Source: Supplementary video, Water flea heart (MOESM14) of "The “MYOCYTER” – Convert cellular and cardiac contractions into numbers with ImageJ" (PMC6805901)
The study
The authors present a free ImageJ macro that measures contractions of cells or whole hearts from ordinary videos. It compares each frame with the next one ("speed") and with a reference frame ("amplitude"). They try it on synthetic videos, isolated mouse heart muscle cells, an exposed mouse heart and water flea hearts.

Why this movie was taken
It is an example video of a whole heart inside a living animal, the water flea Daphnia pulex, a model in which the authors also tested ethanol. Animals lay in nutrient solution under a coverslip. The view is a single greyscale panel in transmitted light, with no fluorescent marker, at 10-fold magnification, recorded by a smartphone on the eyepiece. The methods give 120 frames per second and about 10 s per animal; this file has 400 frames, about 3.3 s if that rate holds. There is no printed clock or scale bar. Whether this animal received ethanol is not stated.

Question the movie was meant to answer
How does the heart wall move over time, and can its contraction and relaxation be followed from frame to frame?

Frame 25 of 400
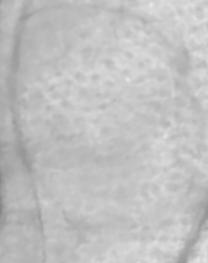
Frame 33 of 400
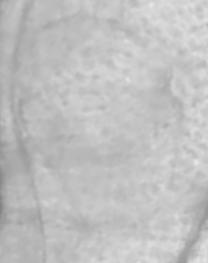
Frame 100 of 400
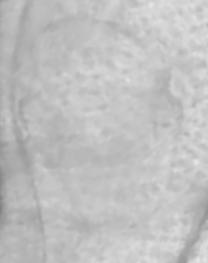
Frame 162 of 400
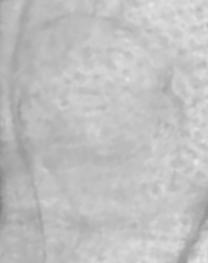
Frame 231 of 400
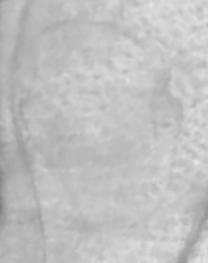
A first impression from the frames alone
Fine streaks appear in the wall at contraction onset, before the outline has moved much. Frames 25, 58 and 286 fall at almost the same moment in three different beats. All three show faint, roughly parallel pale streaks inside the shoulder while the chamber is still near full size. Frames 23, 217 and 251, slightly earlier in the cycle, look smoother there. The notes left the frame 25 streaks open to a focus change, and their return at the same phase makes chance less likely. They may be muscle strands or wall folds that tighten unevenly before ejection, which would give an optical sign of force starting before shortening. A reproducible small tilt of the wall remains possible.

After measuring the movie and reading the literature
Brief streaks as the water flea heart contracts
As this water flea's heart starts each beat, fine horizontal streaks strengthen in its wall for one or two video frames, but the nearby wall edge starts moving at the same time as far as the video can resolve, so the streaks do not show force building before the heart moves.

Not testable here: force, flow through an inlet, and any lead shorter than one frame. There is one animal, no second water flea movie, and ethanol status is unknown.

The streaks are real. With twelve beats aligned, frames 25, 58 and 286 fall within a third of a frame of each other. Streak contrast inside the shoulder rises from 1.84 to 2.44 and falls to 1.59 a frame later. The peak exceeds z = 3 in 10 of 12 beats, and in all 12 it exceeds anything in the same beat's filling frames. The striking flash in the upper rows is caught in only 5 of 12 beats, all within a 0.35-frame window of phase; the lower rows gain in 12 of 12.

Do they come before movement? The shoulder's brightness has changed only 5-7% in the three frames, so the first reader's impression is fair. But the adjacent edge has covered 18-24% of its path. Against each beat's filling trend, streaks and edge both depart in 7 of 7 frames at phase -2..-1.4, and the strong flash follows. One result leans the other way: at -3..-2, streaks exceed three deviations in 6 of 12 frames and the edge in 2 of 12, and in 4 of 12 beats the streak peak comes with the edge at 3-5%. Edge and streak measures differ in sensitivity, so this is a hint, not a lead. Streak contrast also climbs all through passive filling, so it is not in itself a sign of force.

Sideways blur matches the direction index but neither the energy nor the pattern; blending lowers the energy. Compression rhythm and block edges do not follow the streaks, and a static corner is unchanged. Motion-triggered phone processing cannot be excluded.

A dark line across the middle of the heart is beat-locked too. In 12 of 12 beats it creeps through filling, goes to y = 92 at onset, holds still, and swings back 2-3 frames after peak contraction. That time course would suit a lip of the inlet slit. This is inferred; a second line at y 99-100 after onset in 9 of 12 beats fits a simple closing slit less well.

I conclude that wall, and perhaps inlet, structures are rearranged as the wall first moves. The paper's figures, all viewed, and supplements give Daphnia timing and amplitude only. The nearest paper opened, PMC7552287, measures heart size and rate. Faster filming, focused on the line with blood cells tracked, would settle the order of events and what the line is.

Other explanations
1. Force before shortening: about 8%. For: brightness outline nearly still, edge at 3-5% in 4 of 12 peak frames, 6 of 12 against 2 of 12 at -3..-2. Against: that difference is within reach of the two measures' unequal sensitivity (the edge already has mean -0.29 ± 0.08 pixel, same sign in 10 of 12); streaks also grow in passive filling; the strong flash follows the edge. Onset tests: line and edge in the same frame in 10 of 12; streak onset found in only 7 of 12, of which 2 before to 2 after the edge.
2. Wall strands or folds gathering as shortening starts (no lead): about 25% as the main cause. For: in the inner patch vertical-gradient energy rises 33% and horizontal only 10%. Against: no strand resolved; not separable from overlapping layers.
3. Motion blur or frame blending: about 10% as sole cause. For: a 3-pixel sideways blur gives the same direction index (0.171 against 0.174). Against: blurred previous frames reach 1.83-2.03 and blends 1.35-1.81 against real peaks 2.04-3.03; pattern correlation 0.05 inner, 0.18 whole patch.
4. Compression or phone sharpening: about 5-10%. For: a 4-frame rhythm exists (1.03-1.12). Against: streak frames fall on all four positions; 8-pixel row edges 2.40 to 2.32. Motion-triggered codec effects upstream not excluded.
5. Whole-field focus or body shift: below 5%; static corner 3.85 to 3.95, lower heart 1.34 to 1.25. Local tilt remains possible and is close to the best explanation. Percentages overlap.

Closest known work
Nearest opened: PMC7552287 (passages): high-speed ImageJ videography of water flea hearts. Same: organ, living animal, video method. Differs: measures diameters, rates and flow; passages retrieved mention ostia as inlets, yet say the heart has no compartments or valves; no lip motion or onset streaks.
PMC9265036 (opened, search words gave no relevant passage): automated chamber size in water fleas.
PMC2672055 (passages): grasshopper heart by X-ray; ostia inferred from bubbles, active or passive opening not resolved.
PMC9360664 (opened, no heart terms). PMC12173499, PMC6024234, PMC11205733: abstracts only.
Left as new: the brief streaks and the beat-locked midline line in one animal. Wall texture changing as a heart contracts is an ordinary kind of event (established knowledge). Searches cover titles and abstracts of open papers; older Daphnia anatomy is not in reach.

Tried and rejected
Image-wide contrast: too coarse. Default view gain saturated. TV-L1 flow gave 0.4-0.7 pixel where the edge moved several, over-smoothed, dropped. Local phase-correlation registration failed on an argument and was not rerun. Right-edge and top-wall trackers jump between features at some phases; the edge is used from filling to phase +7, the top wall in late systole. My first draft gave 31% edge travel at the streak frames: that was a bin median, and the per-beat values are 18, 24, 21% for the three frames and 3-43% overall. The early acceleration of the midline band did not give a lead in per-beat tests: at -3..-2 only 3 of 12 exceed 3 SD.

